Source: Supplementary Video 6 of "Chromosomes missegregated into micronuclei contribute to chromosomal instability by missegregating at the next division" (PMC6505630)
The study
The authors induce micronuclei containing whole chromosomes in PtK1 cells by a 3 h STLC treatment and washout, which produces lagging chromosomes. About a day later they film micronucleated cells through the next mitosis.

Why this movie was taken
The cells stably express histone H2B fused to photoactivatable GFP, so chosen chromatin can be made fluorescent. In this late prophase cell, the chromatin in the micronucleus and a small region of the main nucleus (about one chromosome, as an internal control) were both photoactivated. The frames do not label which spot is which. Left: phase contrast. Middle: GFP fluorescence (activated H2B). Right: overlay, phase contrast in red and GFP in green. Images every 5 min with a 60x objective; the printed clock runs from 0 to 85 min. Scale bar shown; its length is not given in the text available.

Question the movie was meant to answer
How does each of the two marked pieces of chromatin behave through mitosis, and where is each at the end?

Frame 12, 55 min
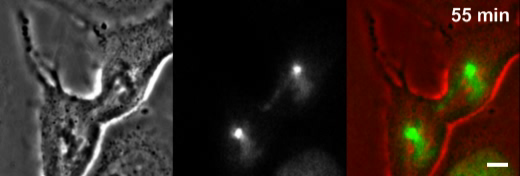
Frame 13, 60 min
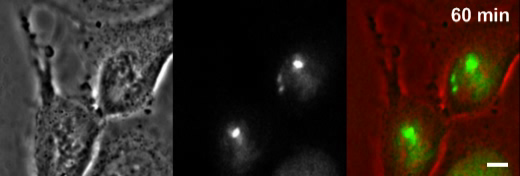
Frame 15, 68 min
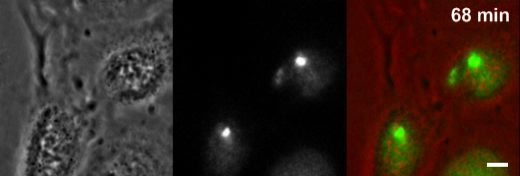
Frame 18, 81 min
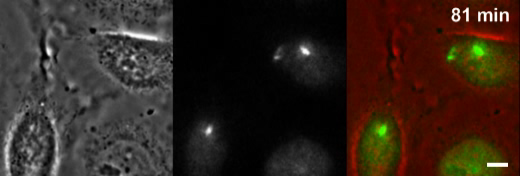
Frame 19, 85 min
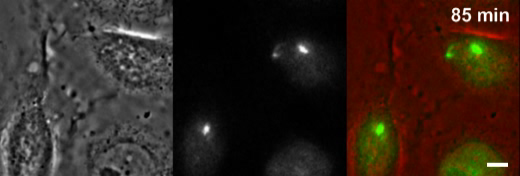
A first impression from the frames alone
The laggard and the control appear to turn together as one rigid unit after mitosis. Frames: between 60 and 85 min the line from the control sister to the laggard swings clockwise, from pointing down and left to pointing almost straight left. By eye on the contact sheets this is very roughly a third of a right angle or more, while their distance hardly changes. The daughter and its nuclear outline also reorient and the nucleus becomes a tilted oval. Inference: a loosely held micronucleus would be expected to drift against the nucleus. Co-rotation at fixed distance suggests mechanical coupling: a nuclear lobe, a chromatin tether, a shared envelope, or a micronucleus tightly wedged against the nucleus. Rotation of the whole daughter could carry a free micronucleus too, so the key comparison is with cytoplasmic landmarks. The notes recorded the constant distance but not the rotation.

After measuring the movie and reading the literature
New micronucleus turns with its nucleus after division
In one dividing cell, the small body made from the stray chromosome turned clockwise along with the main nucleus at nearly constant distance for about 20 minutes, but a round, separate-looking micronucleus in a second cell roughly did so too and a third cell did not clearly do so, so this does not show that body and nucleus are joined.

The test that would decide the coupling claim could not be made. Cytoplasmic granules were too weakly matched between frames, and different regions disagreed in sign. There is no envelope marker and no cutting experiment. The finding is therefore a movement, not a mechanism, in one cell.

In this PtK1 cell both sisters of the micronuclear chromosome lag and enter the upper daughter. Afterwards the line from the control chromosome to the laggard turns 37 degrees clockwise between 60 and 85 min, well beyond the error of about 4 degrees, while its length stays between 26 and 29 pixels. The pair of spots within the laggard turns by a similar amount.

The nucleus turns too. Its phase-contrast texture turns about 28 degrees in all, and the method recovered a synthetic 14-degree turn. From 64 to 85 min this equals the turn of the line, 27.6 degrees. Two results do not fit perfect unity: weak GFP texture gives only about 20 degrees for that window, and in the first four minutes the line moves 9 degrees while the nucleus does not. The neighbour and the lower nucleus exclude field rotation as the cause.

Must the two be joined? Dim fluorescence fills the gap and the nuclear outline tapers to the laggard, as a lobe or bridge would look; so would blur. In Video 3 a round, separate-looking micronucleus also keeps its distance, 61-69 pixels, and turns about 19 degrees while the nucleoli turn about 30. It follows only partly, and its positions were hand-seeded. In Video 7 the lobe swings about 12 degrees in 8 min with almost no nuclear turn. Thus 1 of 2 other measured movies repeats the movement, and constant distance with turning is not specific to a bridge.

The source text and legend do not mention turning. Figure 4A shows the turn in stills and, at 154 min, a rounder body nearer the control, by eye about 4.5 um against 6-7 um. The spacing is therefore not permanent. The nearest paper on a tether describes chromatin stalks in interphase budding, a different origin.

I confirm the observation and leave the coupling undecided. Most likely the daughter nucleus turns as the cell respreads and carries a body close against it; that cause is inferred. A stalk remains possible. Envelope labelling with optical sections, or laser cutting, would decide. My searches found no paper measuring this movement, but they were limited, and its interest is small.

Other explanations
1. Physical joining: nuclear lobe, shared envelope or chromatin tether (about 0.3). For: GFP between laggard and nucleus stays at about 23 grey levels or more, against under 10 a similar distance outwards; the faint nuclear outline tapers to the laggard. Against: one widefield plane between two bright bodies, no envelope marker, and a similar turn by a round micronucleus in Video 3. Not excluded.
2. Whole daughter, cytoplasm included, rotating and carrying a free body (about 0.4; overlaps with the best explanation, so the figures do not sum to 1). For: perinuclear ring matches were clockwise (18, 10, 32, 16, 2 deg); the cell outline changes strongly. Against: correlations mostly 0.34-0.5, and the upper-right cytoplasm gave opposite signs between frames (8, 14, -10, 24, 0). The test failed; it neither supports nor refutes.
3. Nuclear reshaping without turning (about 0.1). Against: left and right halves of the nucleus both turn. For: the nucleus does change shape and GFP texture turns less.
4. Field rotation, drift or tracking error (under 0.03). Against: neighbour and lower nucleus.

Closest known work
Nearest opened: PMC6505630 (source; passages, Figure 4 and supplement): same cell, same fate, turn visible in stills; no rotation analysis. What is left as new is only the measured turn.
PMC3206950 (opened, passages): micronuclei or buds joined to the nucleus by a chromatin stalk, with lamin B1, live and fixed; same idea of a tether, but interphase budding in COLO 320DM cells, and no rotation in the passages read.
PMC6051344 (opened with search words only; no match for rotat, attached, connected, lobe): micronuclear chromatids missegregate at the next mitosis; body text not read.
PMC6679434 (opened, passages): fates of micronuclei in HeLa; no rotation in the passages read.
Nuclear rotation in cultured cells is general knowledge (recalled, not tested; searches 28 and 35 returned no direct paper).

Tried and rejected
Nuclear ellipse orientation: unusable while the nucleus is nearly round and its mask touches the frame edge. Cytoplasm registration, the key control: weak and contradictory, no verdict. Bridge profile: raised signal, not separable from widefield blur. First automatic segmentation of Video 7 picked a neighbouring cell in most frames and was discarded, redone in a check. Not run: rotation measurements in Videos 1, 4 and 5.

